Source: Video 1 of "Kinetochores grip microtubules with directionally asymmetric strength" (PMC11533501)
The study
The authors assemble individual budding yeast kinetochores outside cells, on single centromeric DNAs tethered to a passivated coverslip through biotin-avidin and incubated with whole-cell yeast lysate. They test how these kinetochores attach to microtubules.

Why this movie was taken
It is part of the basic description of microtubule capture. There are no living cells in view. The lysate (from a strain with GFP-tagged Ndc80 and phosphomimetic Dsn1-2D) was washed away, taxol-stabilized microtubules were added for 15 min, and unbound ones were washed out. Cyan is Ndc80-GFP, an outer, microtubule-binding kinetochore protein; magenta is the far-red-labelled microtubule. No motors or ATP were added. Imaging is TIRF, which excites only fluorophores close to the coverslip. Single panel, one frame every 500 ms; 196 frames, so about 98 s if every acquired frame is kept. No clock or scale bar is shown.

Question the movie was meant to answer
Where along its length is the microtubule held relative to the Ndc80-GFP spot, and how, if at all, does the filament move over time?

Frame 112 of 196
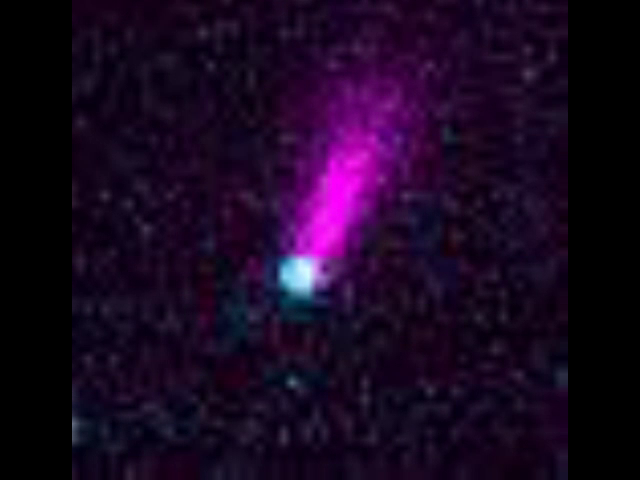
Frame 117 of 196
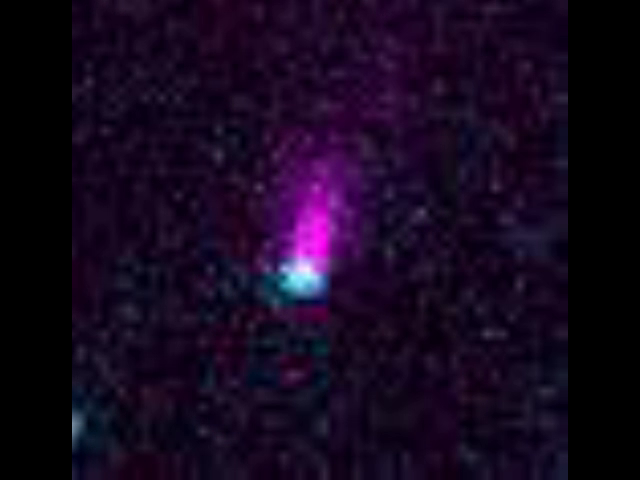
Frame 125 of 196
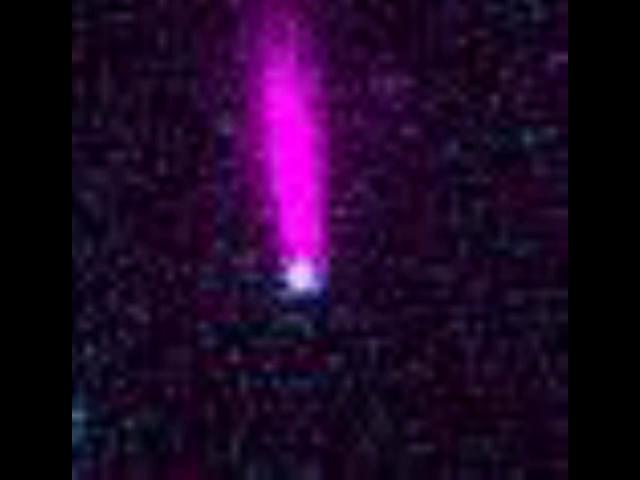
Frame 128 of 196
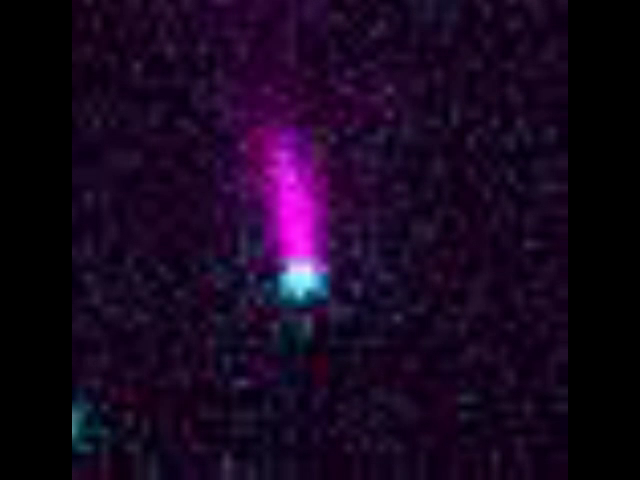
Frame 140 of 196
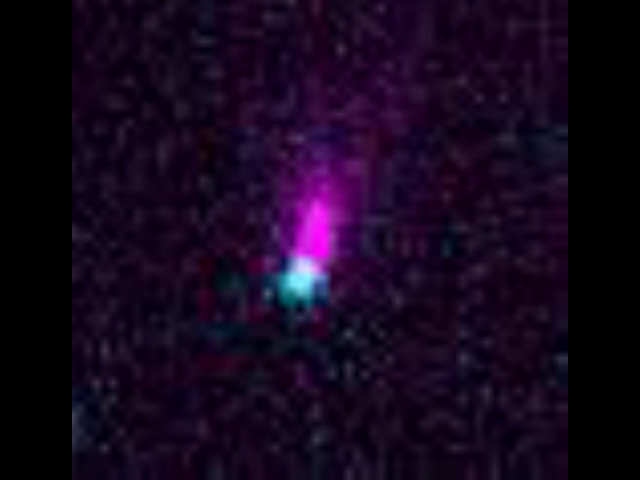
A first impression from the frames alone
The kinetochore holds a stabilized microtubule at or very near one end, with no second arm even when the filament lies nearly flat. Seen: in the sampled frames 112, 125, 143, 154, 160, 162 and 163 a long rod runs from one side of Ndc80-GFP, in some reaching the edge of view, and the opposite side stays empty. Known: Ndc80 complexes bind the lattice wall, and a long filament offers far more wall than tip, so random side capture should usually give two arms. Inference: if this geometry is common, something in the assembly favours the tip (for example Dam1 complex or Stu2 carried over from lysate), or a side-bound filament had already slid to its end during the 15 min incubation. Either would be end-on-like holding without added motors, ATP or tubulin turnover. One filament cannot separate these, nor exclude a side grip within a diffraction-limited distance of the tip, and polarity is unmarked.

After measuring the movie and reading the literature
Isolated kinetochore holds a microtubule by its tip
A yeast kinetochore built on glass holds a stabilized microtubule at or very near one end, with no detectable second arm on the other side; this is real, and it is what the source paper made this movie to show.

Tests not run first. The reader's wider inference, that something in the assembly favours tips over the wall, needs a count of tip- against side-held filaments compared with chance, films of the capture moment, and Dam1 or Stu2 depletion. None can be done with four chosen movies, so that part is untested here.

What is seen. In Movie 1 one microtubule pivots about one fixed Ndc80-GFP spot and always leaves it on one side. In 107 of 196 frames the rod is clear; the near arm averages 155 grey levels and the opposite side 1.1 +/- 4.4. No frame of the 107 has a far arm above 10% of the near one, and in the 31 brightest the maximum is 5%. The rod points down early and up later, and the empty side swaps with it. Clipping cannot remove an arm.

Controls. The second arm is found in 194 of 196 frames of side-attached Movie 2 and all 200 of Movie 4. Tip-attached Movie 3, aligned by flow in alternating directions, has none in 166 steady frames.

Against an exact-tip reading, the red edge lies 13.6 px beyond the GFP centre, partly from clipping, and an overhang shorter than about half a spot width would be missed. "At or very near one end" is as far as the pixels go.

What it means. Two of two tip-attached filaments opened are held at or near an end without added motors, ATP or tubulin turnover. Polarity is unmarked here; the paper reports 162 of 196 tip-bound filaments held by plus ends and about threefold higher rupture force at plus ends. That supports plus over minus, not tip over wall. Direct capture or earlier sliding is open: the authors did not film capture, saw no thermal sliding, and mention a couple of flow-driven conversions.

Is it new? No. Video 1 is the paper's named example of tip attachment, shown in Fig. 1D. Polarity marking is in Fig. 2A and S2, subdiffraction positions in Fig. 3 and S4, and the sliding question was asked and answered in review. The nearest other paper opened, the group's protocol PMC12833015, repeats the distinction. What is left is a tip-versus-side count. Low interest: a correct reading of a published result.

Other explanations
1. A side-bound filament slid to its end before imaging. For: a couple of flow-driven side-to-end conversions reported by the authors. Against: they saw no thermal diffusion of microtubules relative to kinetochores. Not testable here, since capture was not filmed; 15-25% for this filament.
2. A side grip with a short overhang. For: the edge extends past the GFP centre, and overhangs up to 15 px would be missed. Against: the filament swivels in and out of the TIRF field about one end, unlike the in-plane propeller of V2. About 10-15%; compatible with "very near one end".
3. The far arm tilts out of the TIRF field. Against: flow-aligned V3 is also one-armed. <2%.
4. Display or compression hides a far arm. Against: V2, in the same format, shows it in 194 of 196 frames. <2%.
5. Chance near-end capture across a population. Not testable from four chosen movies; no tip-versus-side count against chance found in the passages read.

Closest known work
Nearest: PMC11533501, the source (opened, passages): same movie, same observation, plus the polarity result. Nothing in the observation is left as new; only a tip-versus-side count against chance, and the capture route, remain unreported in what I read.
PMC12833015 (opened, passages): the group's 2026 protocol for the same assay; same tip-versus-side distinction and plus-end preference.
PMC6097842 (opened, passages): de novo kinetochores from Dsn1-2D extract bind taxol microtubules in bulk; lost only when Ndc80 and Sli15 are both depleted; binding mode left open.
PMC9259035 (opened, passages): lysate kinetochores move laterally to plus ends and become end-on, dependent on Kip3; differs in having motors and dynamic microtubules.
PMC8050843, PMC6459870 (abstracts only): reconstituted lateral and end-on attachment, end conversion. PMC12082346 (abstract only): Stu2 and lateral transport. Huitorel and Kirschner 1988: known only as cited in the source.

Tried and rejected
The first V2 measurement (ratio 0.13) used a search box that missed the spot (spot SD 20-24 px); repeated with a corrected box (0.69, spot SD 2 px). The first V3 sector measurement gave ratio 0.11 with about 2% of 192 frames above 0.25; it took a maximum over sectors, which inflates noise (side maximum equally high), and included reorienting frames; the direct profile gives 0.002 and 0 of 166. Edge movement in V1 from -17 to about -9 px follows filament direction and fits mostly as a channel offset, so I make no sliding claim. Nanometre calibration failed: V1 has no scale bar, and automatic detection of the V3 bar picked up the wrong pixels, so that px/um value is discarded. The commentary PMC11670650 was unavailable.

